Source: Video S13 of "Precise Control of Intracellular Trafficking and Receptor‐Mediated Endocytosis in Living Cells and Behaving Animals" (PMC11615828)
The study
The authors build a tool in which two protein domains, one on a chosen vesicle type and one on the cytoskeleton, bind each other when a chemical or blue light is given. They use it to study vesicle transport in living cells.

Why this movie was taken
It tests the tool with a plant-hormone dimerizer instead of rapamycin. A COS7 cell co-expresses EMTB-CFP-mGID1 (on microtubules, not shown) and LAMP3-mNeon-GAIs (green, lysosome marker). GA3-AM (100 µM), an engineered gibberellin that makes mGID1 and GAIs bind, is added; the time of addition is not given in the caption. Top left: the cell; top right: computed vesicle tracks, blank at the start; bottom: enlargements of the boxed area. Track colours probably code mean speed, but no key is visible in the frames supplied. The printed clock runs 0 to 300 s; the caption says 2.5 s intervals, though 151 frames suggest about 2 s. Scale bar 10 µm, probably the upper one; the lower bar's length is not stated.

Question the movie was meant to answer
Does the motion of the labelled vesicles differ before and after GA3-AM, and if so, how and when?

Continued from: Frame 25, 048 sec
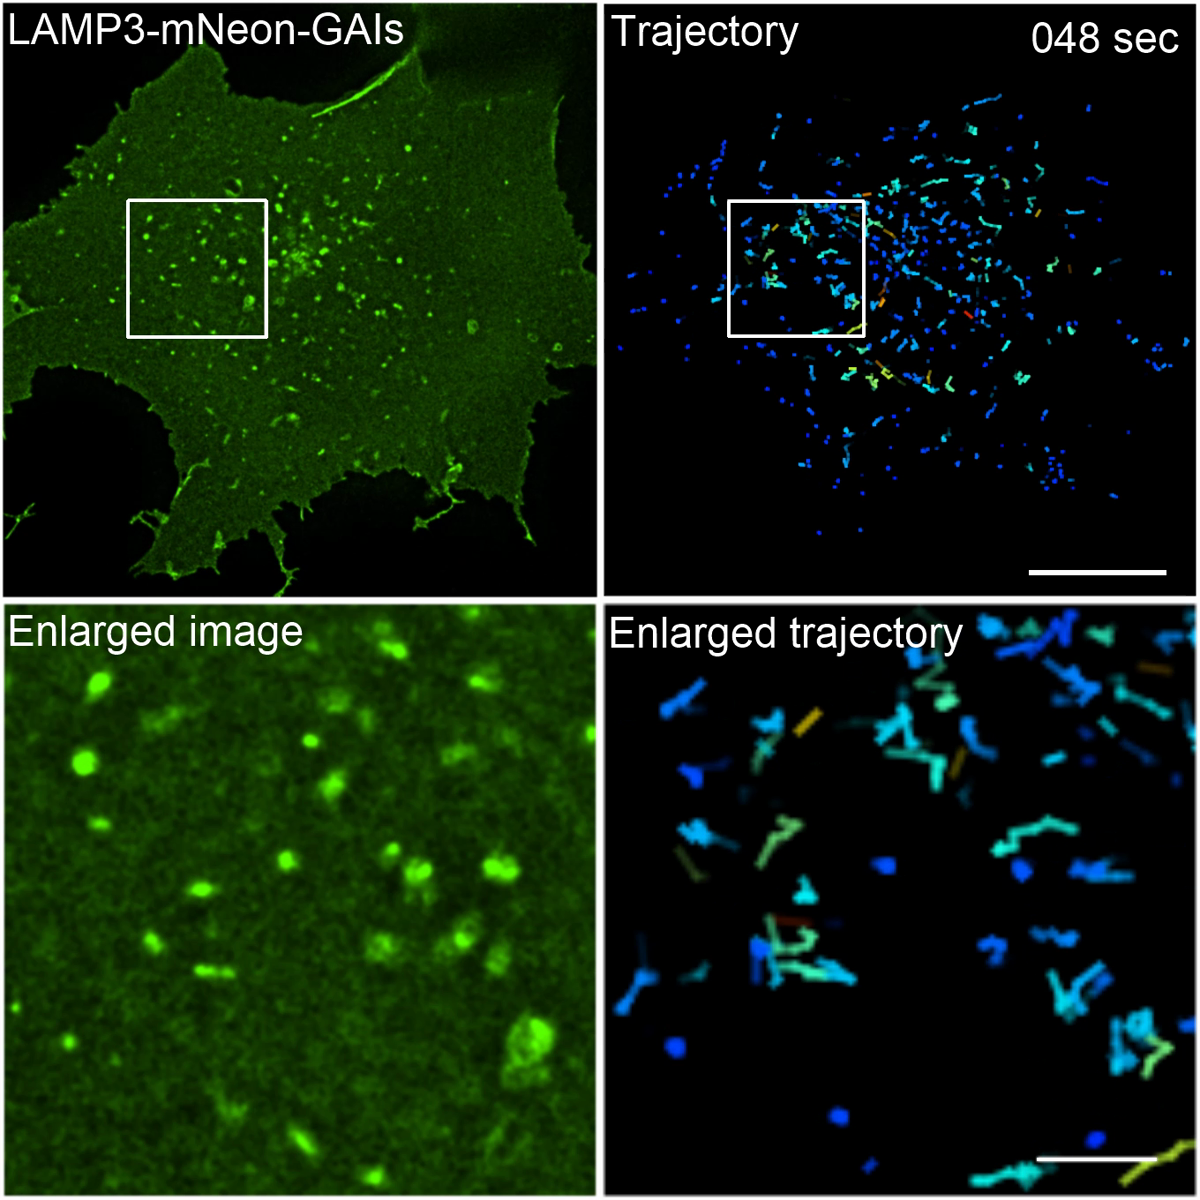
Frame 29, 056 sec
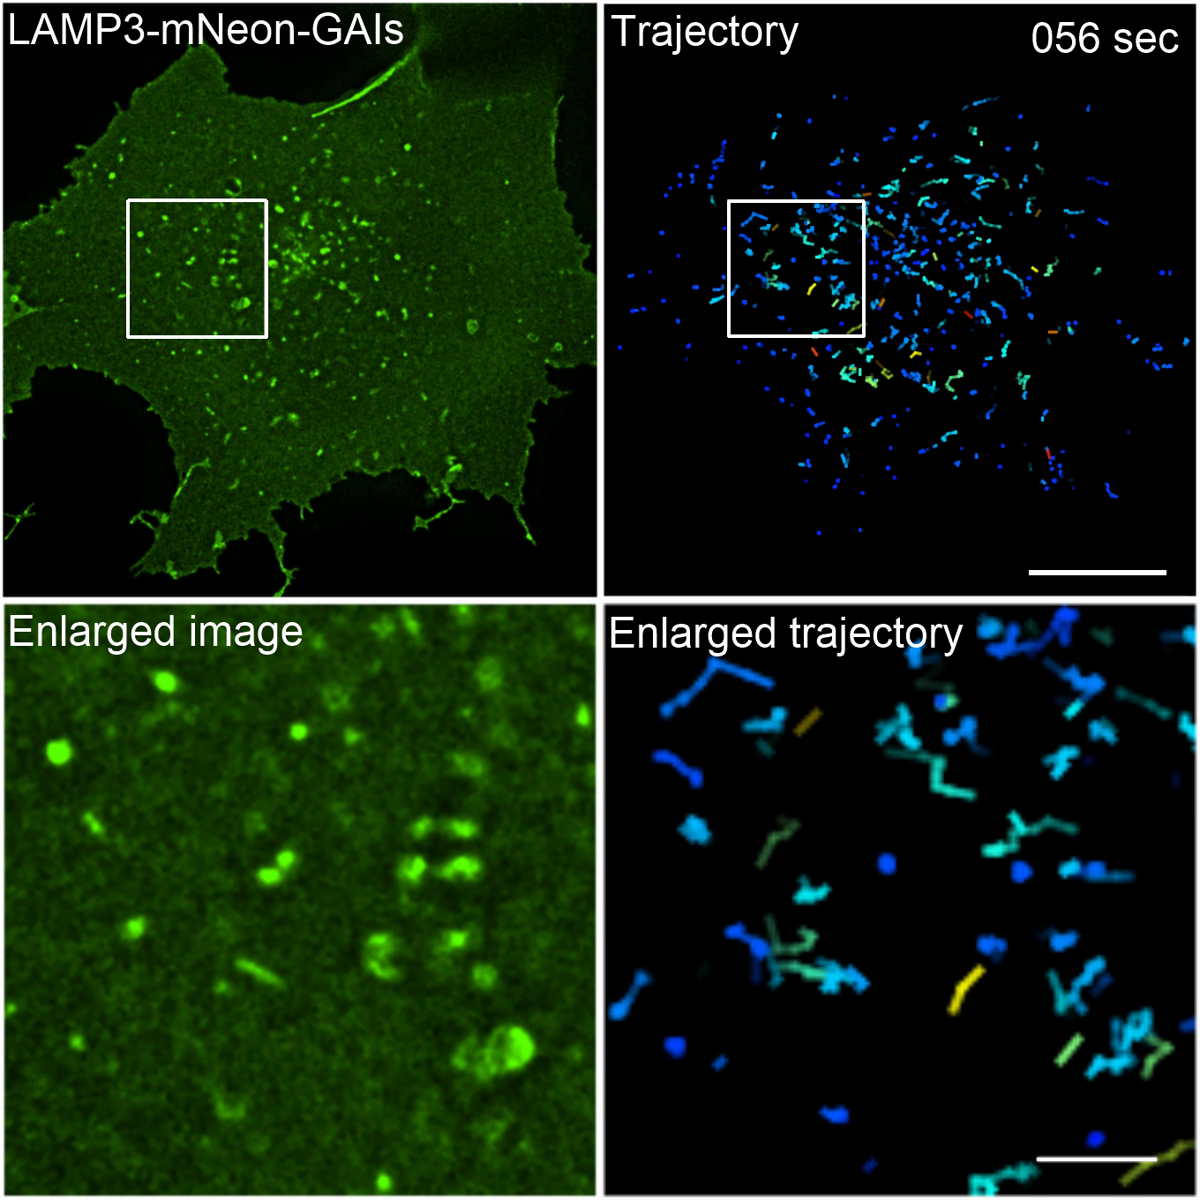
Motors are still moving lysosomes in both directions, often into contact with one another, so there is still no population-wide GAIs–mGID1 tether at 56 s. In the enlarged region, a rod-like organelle that stays elongated runs inward at 0.6–0.7 µm/s until 52 s, slows to less than a third of that, and by 56 s lies against a dim, ring-like lysosome. Dynein probably carried it. The slowing could be motor detachment or the approach to its partner, and the resulting crescent does not separate docking from fusion.

Another lysosome wavers until 54 s, then jumps about 1.4 µm inward within 2 s and stops against a nearly stationary one. Two bright neighbours move oppositely, one inward by over 1 µm and the other slightly outward, which argues against whole-cell drift.

The rod from the former trio slides inward and thins, with a faint spot beside it at 54–56 s, possibly a shed fragment. The large organelle's dim companion keeps shifting around its rim.

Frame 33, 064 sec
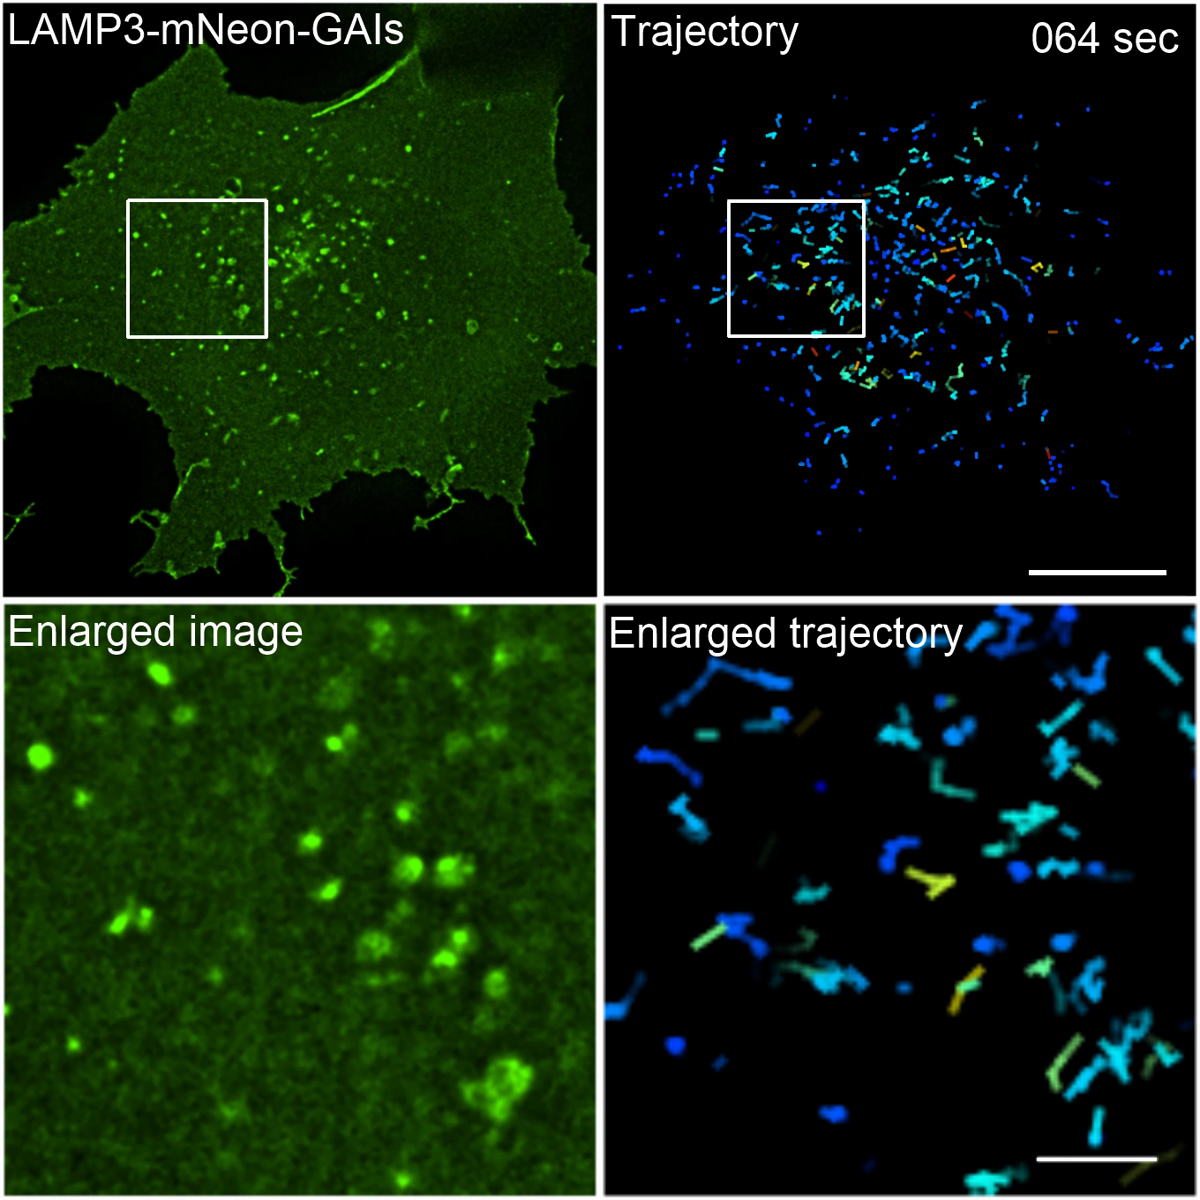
Lysosomes are still moving and exchanging partners, so 64 s shows no population-wide GAIs–mGID1 tether. A rod-shaped organelle new to the enlarged region enters from its outer side by 60 s, runs inward at about 0.6 µm/s, then slows by more than half and shortens beside another lysosome at 64 s. Dynein probably carried it, with contact or motor release ending the run.

The rod forming the crescent around the dim ring has moved on by 58 s, about 0.7 µm inward, and settles against a brighter lysosome. That earlier contact was therefore passing overlap or brief docking, not full fusion. The lysosome that jumped against a stationary one also separates again, opening a gap of about 1 µm before slipping back.

The thinning rod covers about 2 µm inward while dimming, perhaps leaving focus. The large organelle's companion moves around its rim until the two become hard to distinguish, through overlap or merging.

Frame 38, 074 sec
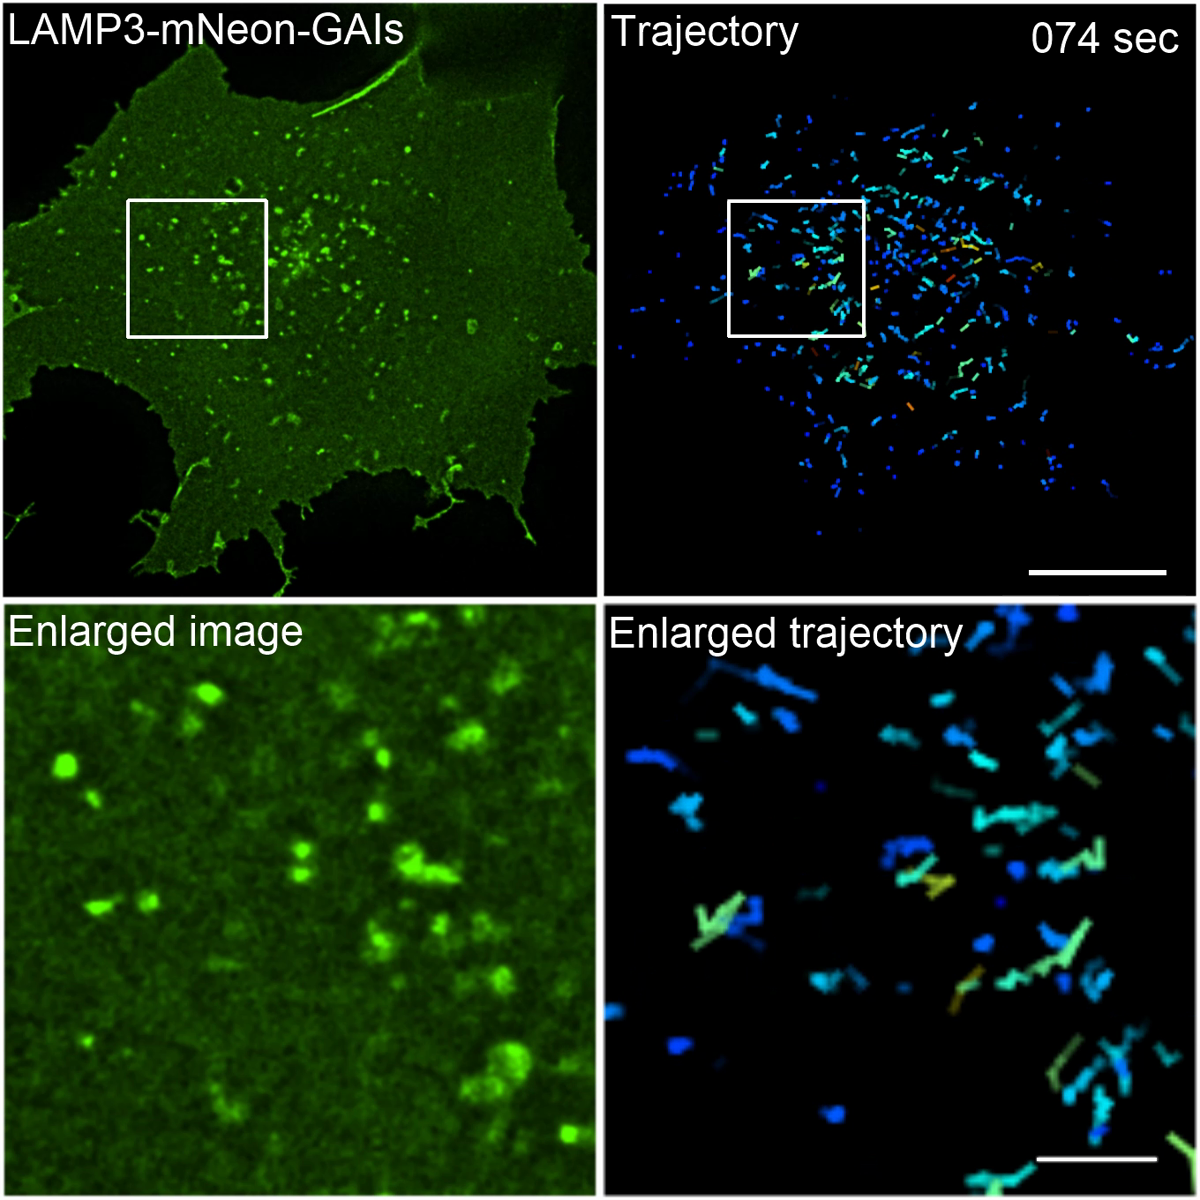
Motors are still pulling, stretching and regrouping lysosomes, so there is no population-wide GAIs–mGID1 tether by 74 s. In the enlarged region, a rounded lysosome stretches between 64 and 70 s into a rod about 1 µm long. By 74 s the rod tilts the other way and lies about 1 µm farther outward, against a rounder neighbour. Most of that move takes the last 2 s. Opposing motors, or motors on separate microtubules, could stretch the membrane this way, with kinesin probably winning at the end.

Two bright lysosomes touch at 68 s but are distinct again by 70 s, and they stay side by side through 74 s, favouring brief docking or overlap over full fusion. Another rod slides outward, away from its partner, while two lysosomes nearer the periphery barely move until 70 s, then travel inward by roughly 0.5 and 0.9 µm. The large organelle's companion is resolvable again, so overlap now explains its apparent merging better than fusion.

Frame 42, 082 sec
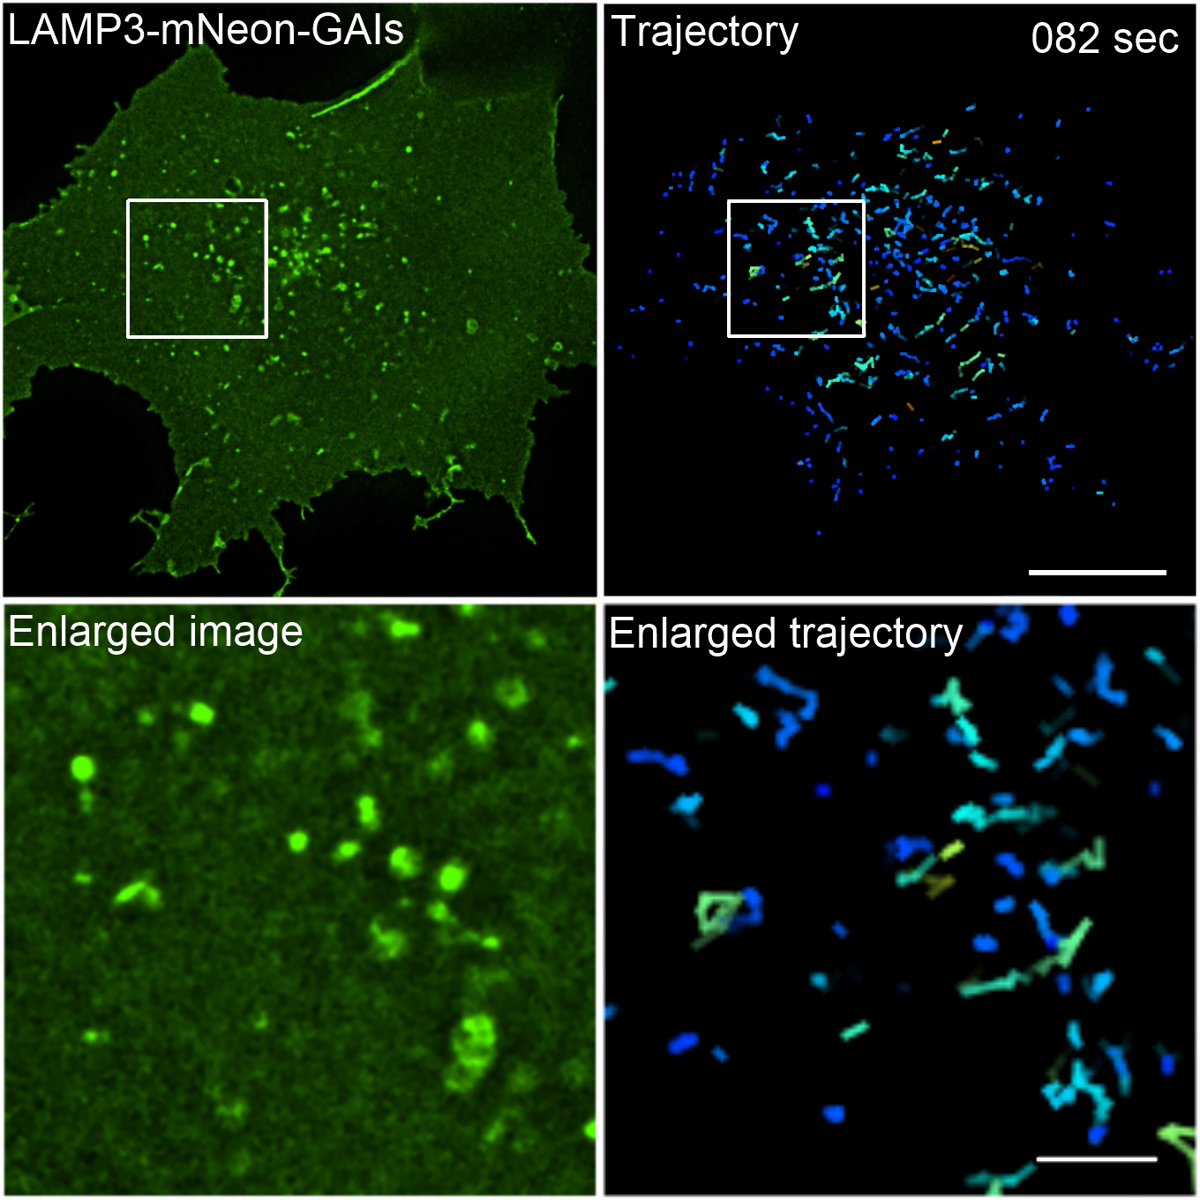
Lysosomes are still being carried short distances, parting from some neighbours and meeting others, so there is still no population-wide GAIs–mGID1 tether at 82 s. In the enlarged region, two bright, touching lysosomes come apart after 76 s. One moves inward by nearly 1 µm until 80 s and then stalls, while the other barely moves. Dynein probably pulls the mover, and the separation favours contact over completed fusion.

New contacts form late: between 80 and 82 s an organelle that had wavered in place moves about 0.6 µm inward to meet its neighbour, and another closes a similar gap in the opposite direction. The rod lying against a rounder lysosome becomes compact by 76 s, perhaps as tension on its membrane relaxes, and both then stay nearly fixed.

The large, dim-centred organelle shifts about 0.7 µm, fastest at 76–78 s, with its companion keeping contact. The pair may be linked, and neither is firmly anchored. Individual stalls remain compatible with ordinary pausing.

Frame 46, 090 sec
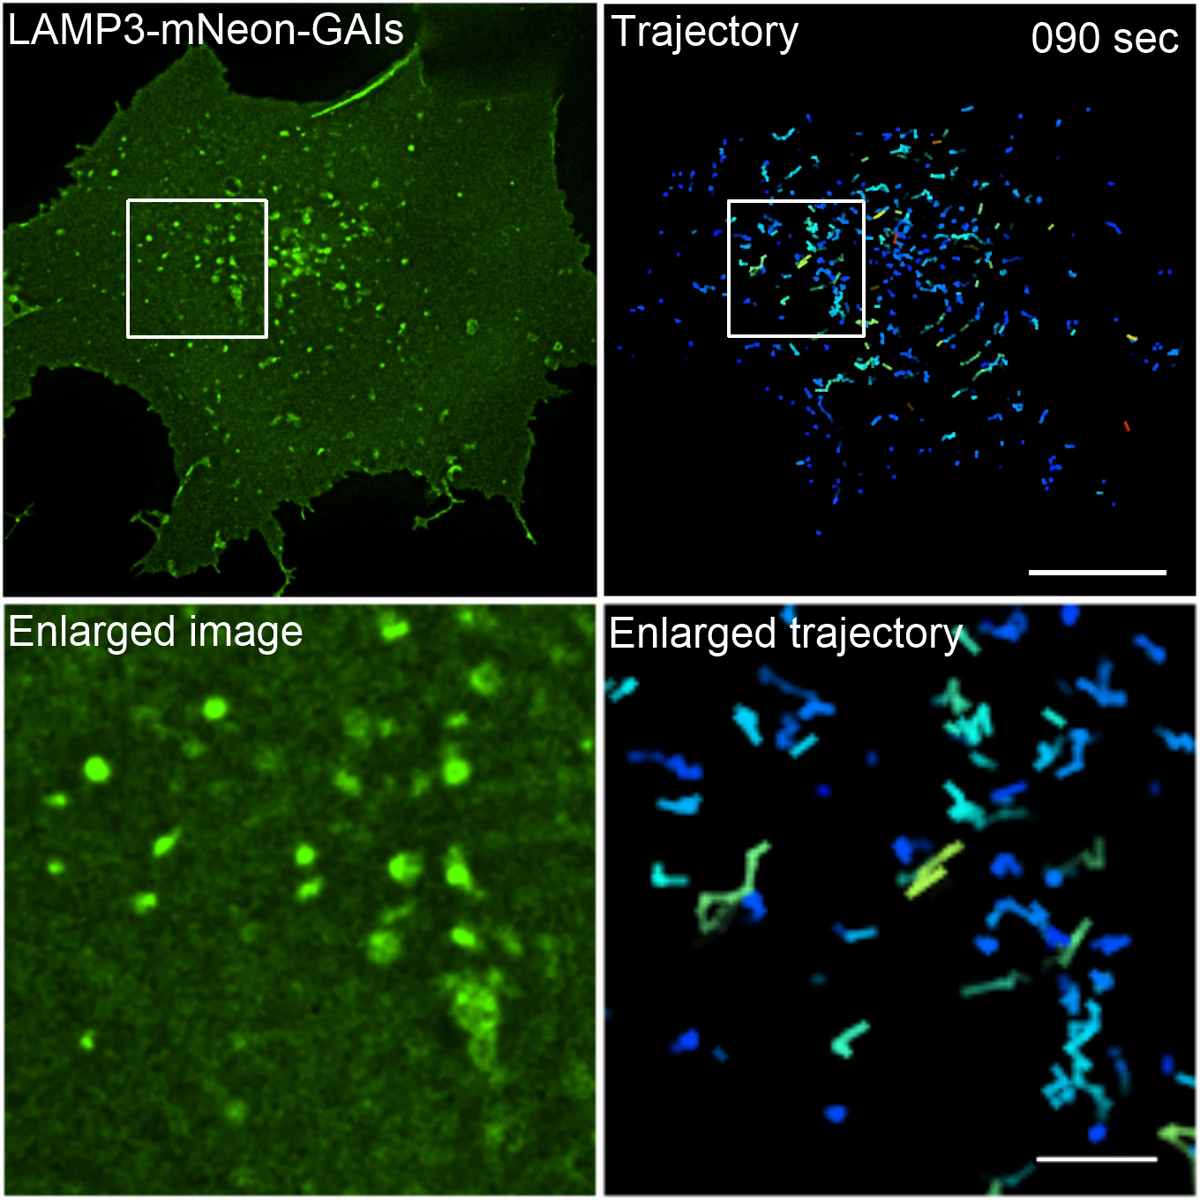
Motors still pull lysosomes apart and drive them back and forth, so there is no population-wide GAIs–mGID1 tether at 90 s. In the enlarged region, a small, elongated lysosome moves outward by nearly 1 µm until 86 s, reverses by about 0.5 µm, then moves outward again, at roughly 0.2–0.3 µm/s along nearly the same line. Such shuttling probably reflects kinesin and dynein alternating on one microtubule, and a firm anchor should prevent it.

On the outer side, the two lysosomes that met between 80 and 82 s, and then looked like one bent body, are apart again by 84–86 s. Their gap widens to about 1 µm, the leading one drawn out into a tail as if pulled from one end. The second pair that met at 82 s becomes compact at 86 s but is two dimming bodies again by 88 s. Both meetings were therefore contact or overlap, not stable fusion.

The large organelle loses its clear ring outline as small, dim bodies appear beside it, perhaps clustering, changing shape or leaving focus. Meanwhile, several isolated bright lysosomes barely move, much as before.

